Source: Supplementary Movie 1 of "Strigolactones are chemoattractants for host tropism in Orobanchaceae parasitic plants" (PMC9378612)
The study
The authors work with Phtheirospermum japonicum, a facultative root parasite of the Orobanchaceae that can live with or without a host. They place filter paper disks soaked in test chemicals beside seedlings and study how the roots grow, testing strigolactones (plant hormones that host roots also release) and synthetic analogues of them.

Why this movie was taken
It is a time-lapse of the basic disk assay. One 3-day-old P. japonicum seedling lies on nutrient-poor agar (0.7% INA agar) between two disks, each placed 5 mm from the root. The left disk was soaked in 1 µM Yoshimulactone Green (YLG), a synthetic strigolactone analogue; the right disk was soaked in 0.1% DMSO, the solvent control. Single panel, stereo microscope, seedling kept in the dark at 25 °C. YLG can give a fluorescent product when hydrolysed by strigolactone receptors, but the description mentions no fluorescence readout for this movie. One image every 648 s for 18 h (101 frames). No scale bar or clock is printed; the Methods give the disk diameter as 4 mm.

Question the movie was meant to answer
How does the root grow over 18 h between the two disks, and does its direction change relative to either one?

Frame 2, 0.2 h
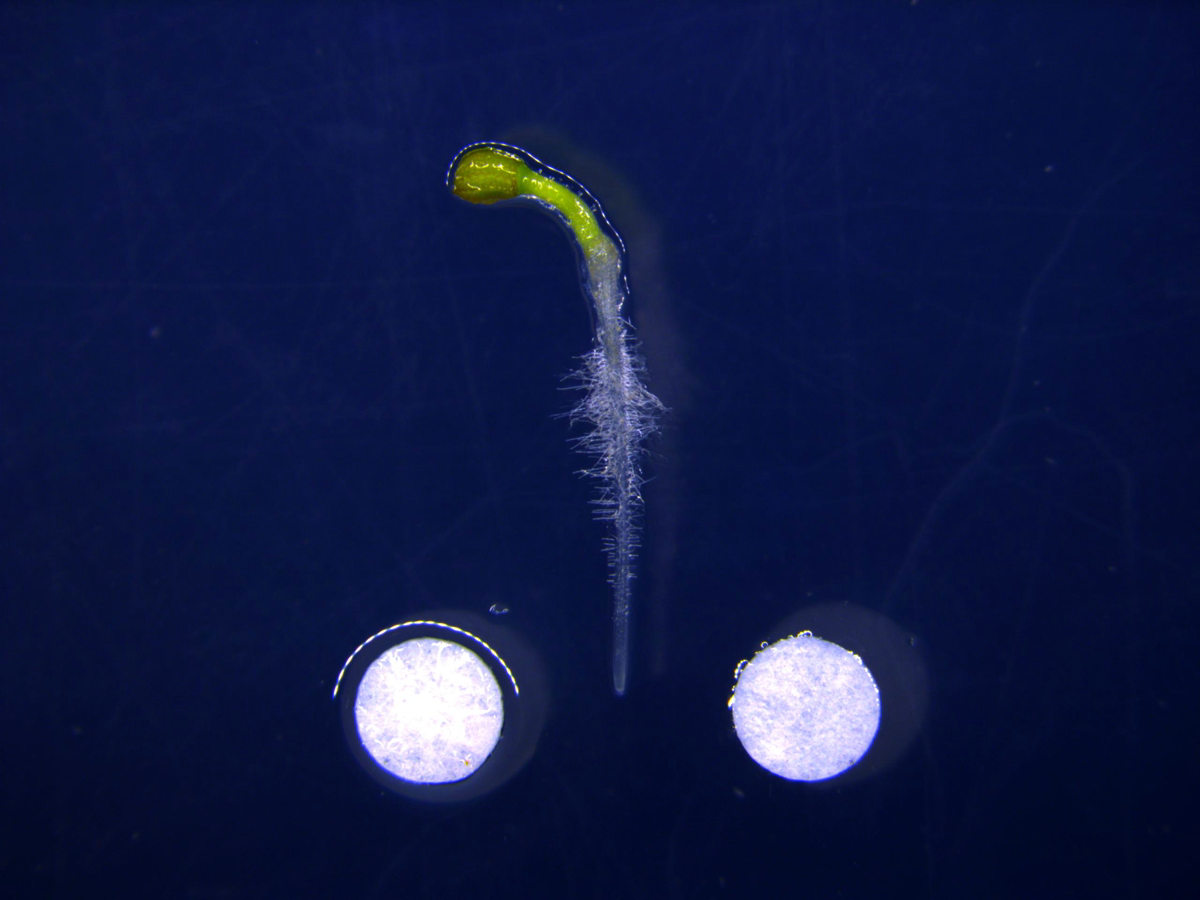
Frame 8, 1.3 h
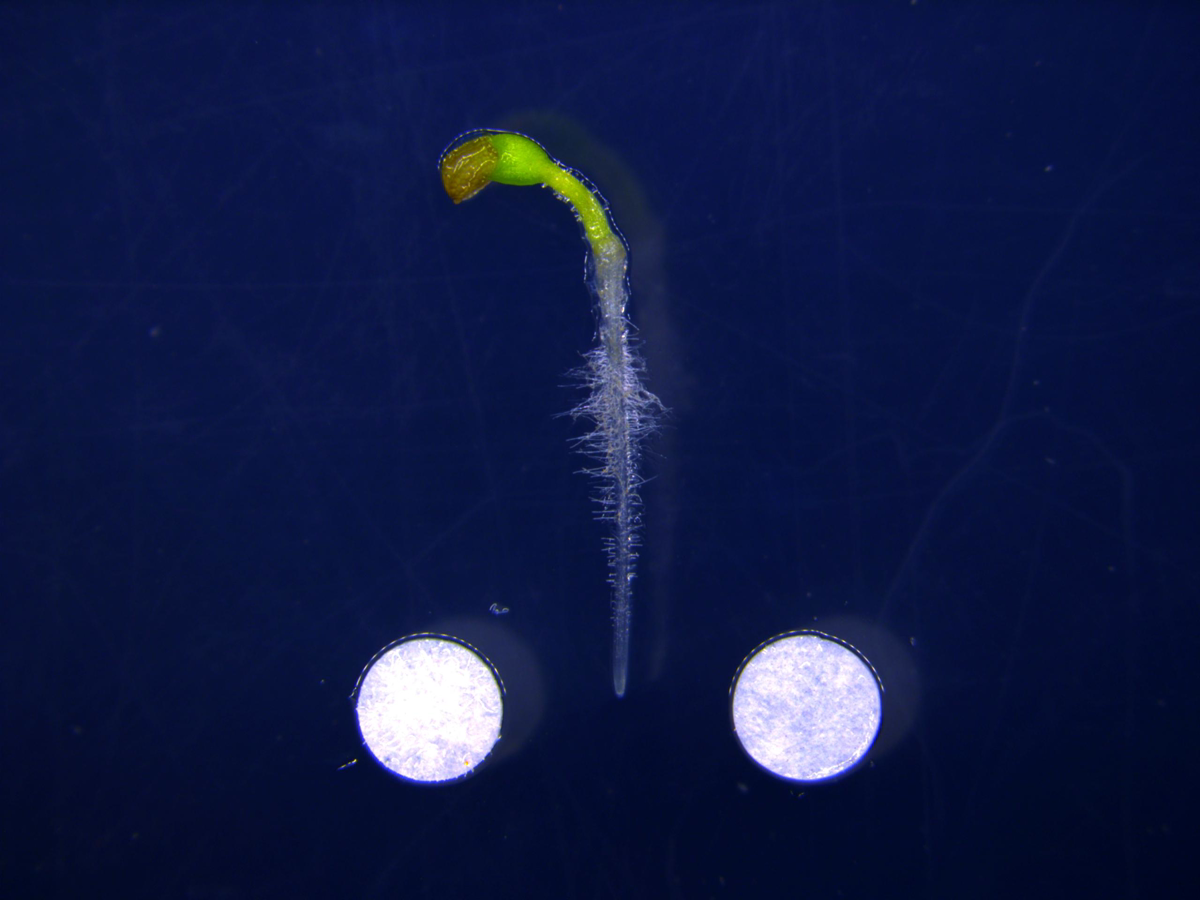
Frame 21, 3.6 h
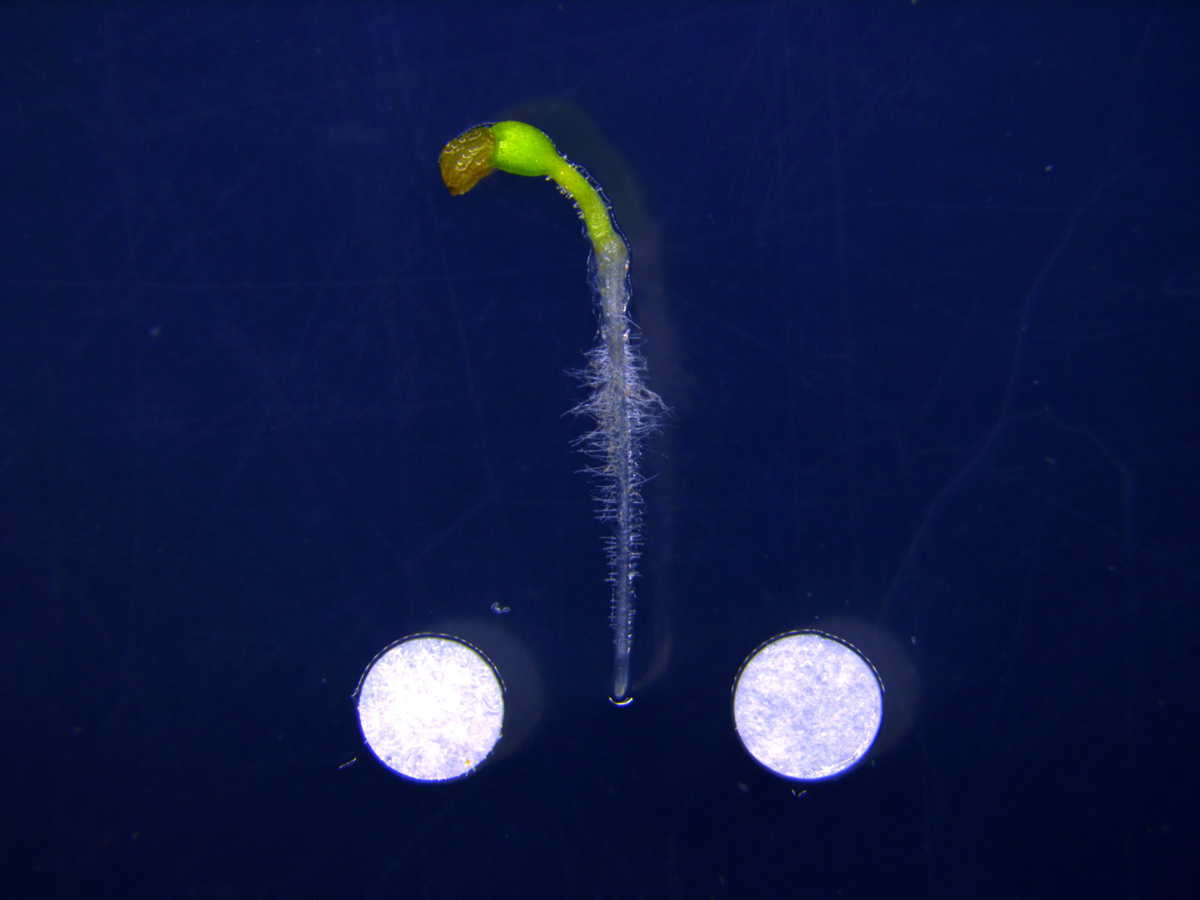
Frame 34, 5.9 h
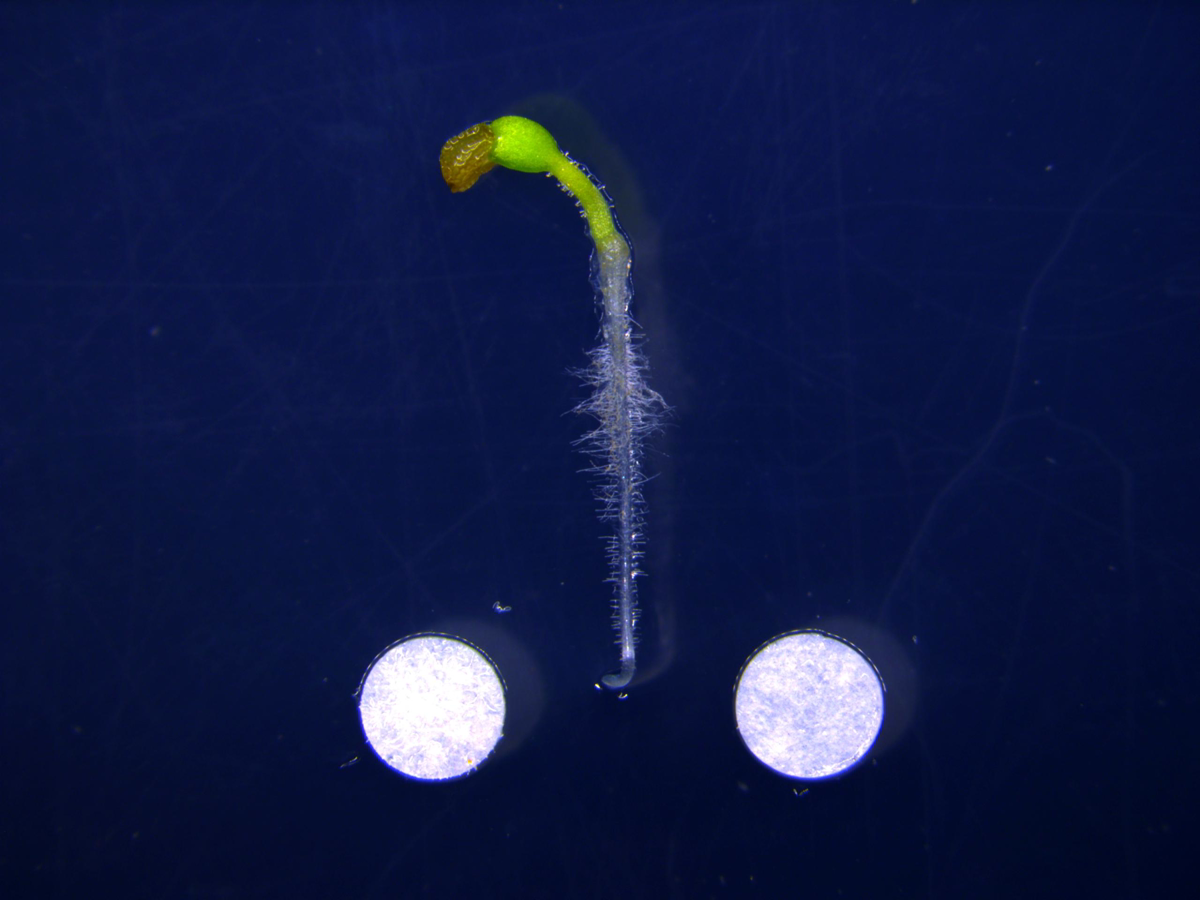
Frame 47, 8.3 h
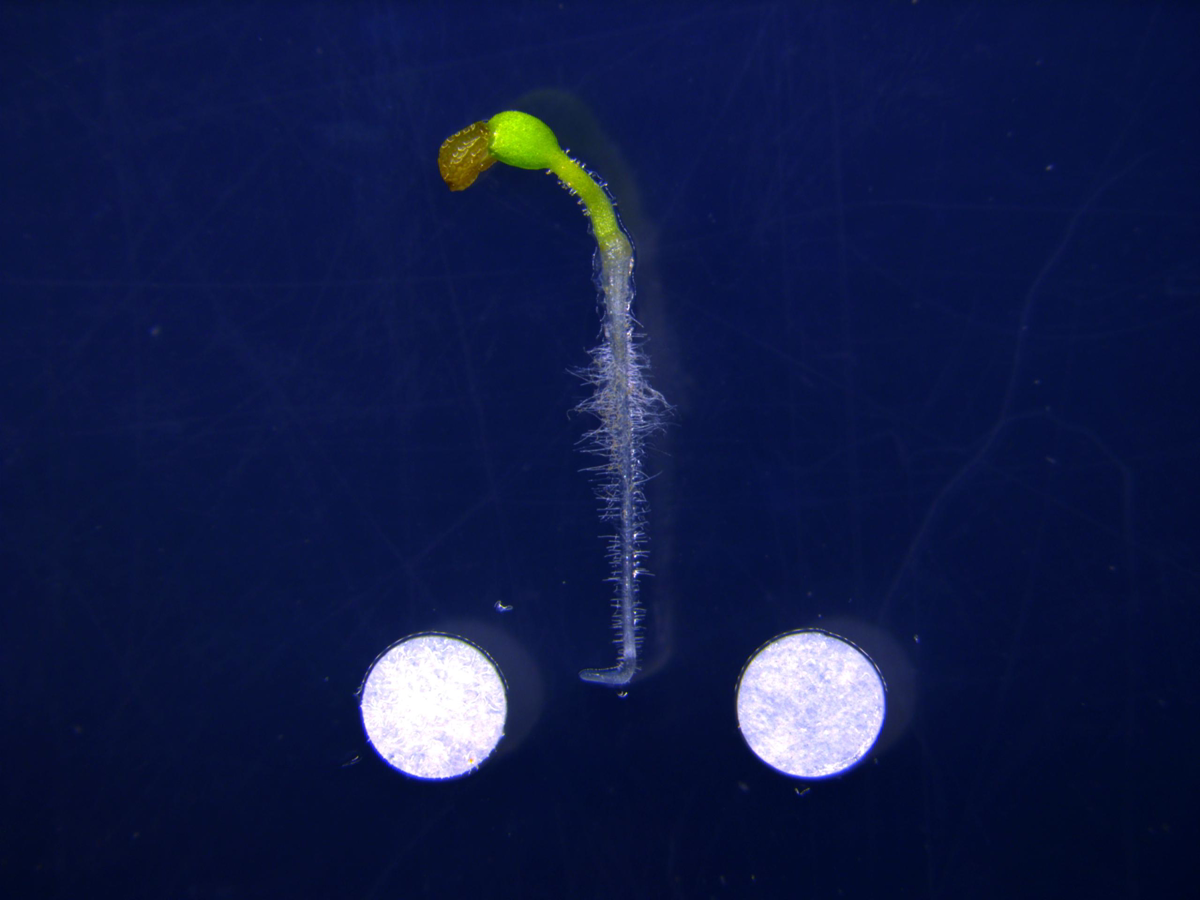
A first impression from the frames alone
A single fast turn of about 90° toward YLG, with no counter-bend. Seen: the root is straight at 4.0 h, leaning by 4.5 h and nearly across its old axis by about 6 h, roughly 45° per hour. It shows no trial bend toward DMSO and no overshoot. Inference: the few hours' delay and the direction fit a diffusing YLG cue read as a difference between flanks, with the DMSO-facing flank elongating faster. The nearly switch-like turn after about 4 h of sideways neutrality suggests a threshold or a gating event. The background anticipates a possible directional response, but not this abruptness. One seedling cannot exclude chance or an inbuilt handedness.

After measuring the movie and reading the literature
Parasite root dives, then turns toward strigolactone mimic
In the one root filmed, the tip did swing about 90 degrees toward the strigolactone-like chemical at about 4 to 6 hours, but its displaced ghost image suggests it was first growing down out of view into the agar, so the quiet wait and the switch-like turn are probably partly a viewing effect.

One 3-day-old Phtheirospermum root lay between a YLG disk and a solvent disk. The first reader saw it stay straight for four hours, then swing about 90 degrees toward YLG in two, and suggested a threshold or gate. Everything below about the movie rests on this single root; no swap or solvent-only movie exists.

The turn is real. Frames are continuous and drift is smooth. The projected tip angle is near zero until about 1.5 h, 14 degrees by 3.2 h, 41 by 5.0 h and about 98 by 5.9 h, near 40 degrees per hour. A longer measuring window lags by about half an hour, and thresholds disagree between 4.1 and 5.6 h, so the speed is approximate. The tip makes no bend toward DMSO.

Details change. A small lean begins at about 2.3-2.9 h; near-tip displacement then partly relaxes while the shank bows about 1.5 pixels toward DMSO, and the decisive turn starts after about 4.3 h. After 6 h the tip points somewhat past the disk (93-110 against about 81 degrees).

The root was probably not idle. Each object has a faint displaced ghost. The two disks and the upper root keep their ghost offset, while near the tip the ghost closes on the root and merges with it by 3.2 h at the latest. A bright crescent appears at the tip at 2.7 h. I infer that the root grew down through the soft agar and may have met the dish floor. A steep tip has little direction in a top view, so the wait and the fast swing are partly projection. A further test on the horizontal segment was inconclusive, and the ghost taper was already present by 1 h.

The leftward direction is best explained by the paper, not by this movie. YLG attracts over half of roots and DMSO none, auxin and PIN2 reporters are asymmetric at 3 h, and a dominant-negative receptor abolishes bending. A 3 h onset and simple diffusion suffice; a sensing gate is not needed, though not excluded.

Touch is a possible contributor to timing: Arabidopsis roots bend within 20 minutes of a barrier. Against it, a slight lean precedes the crescent, the main turn comes over an hour later, and solvent roots do not bend. Whether those reached the floor is unknown.

Movie 2 is not a replicate. Stills show similar elbows. The turn is the source paper's headline result. What is added is a time course for one root and a caution about reading speed and delay from a top view.

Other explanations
1. Touch at the dish floor contributes to timing or sharpness (about 0.3). For: crescent (2.7 h), ghost merging (2.3-3.2 h) and first clear lean fall together; tip x stays near 618.3-618.6 while the shank bows and returns, as in buckling; Arabidopsis roots bend within 20 min of a barrier. Against: a 3-4 deg lean exists at 2.0-2.5 h, before the crescent; the main turn starts over 1 h after it; DMSO roots scored 0%, though whether they reached the floor is unknown. Contact itself is inferred.
2. Threshold or gate in strigolactone sensing (about 0.1-0.15). For: acceleration after about 4.3 h. Against: onset at 2-3 h; projection and diffusion are sufficient.
3. Chance, circumnutation or inbuilt handedness (about 0.15). For: n = 1; nitrate-starved Arabidopsis roots coil one way on horizontal plates; the paper's disks are described on the left and I found no disk swap for this assay. Against: 0% DMSO tropism.
4. Drift, splice or tracking artefact explains the turn (<0.02): checks.
5. Ghost unrelated to depth (about 0.12): against it, disk and upper-root ghosts keep their offset while only the near-tip ghost closes. For it: no independent depth measure, and the segment test was inconclusive.

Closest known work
Nearest: PMC9378612 (source, opened in passages): same movie, chemical, direction and mechanism. Left as new: only the time course in one root and the inferred dive.
PMC6972528 (opened, passages; commentary on Lee et al.): Arabidopsis roots bend within 20 min of a barrier through auxin asymmetry. Same: bend at an obstacle; differs: no chemical cue, non-parasite.
PMC7288464 (opened, passages): nitrate-starved Arabidopsis roots coil on horizontal plates through PIN2/AUX1. Same: lateral turning on nutrient-poor flat plates; differs: days, no point source.
PMC8414798 (opened, passages): Orobanche cumana germ tubes bend to costunolide, not GR24; scored at 5-7 days.
PMC9397475 (not opened, abstract only): strigol-induced germination in P. japonicum.

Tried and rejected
Two segmentations discarded: one crashed, one lost the dim tip in frames 8-31. Angles after about 9.7 h not used (bright arcs). Tip sharpness as a depth cue rejected (crescents dominate). Surface-ghost test of the horizontal segment inconclusive. Exact time of ghost merging not settled: 2.3-3.2 h. Movie 2 rejected as a replicate. Literature search for roots meeting a dish floor found nothing matching.

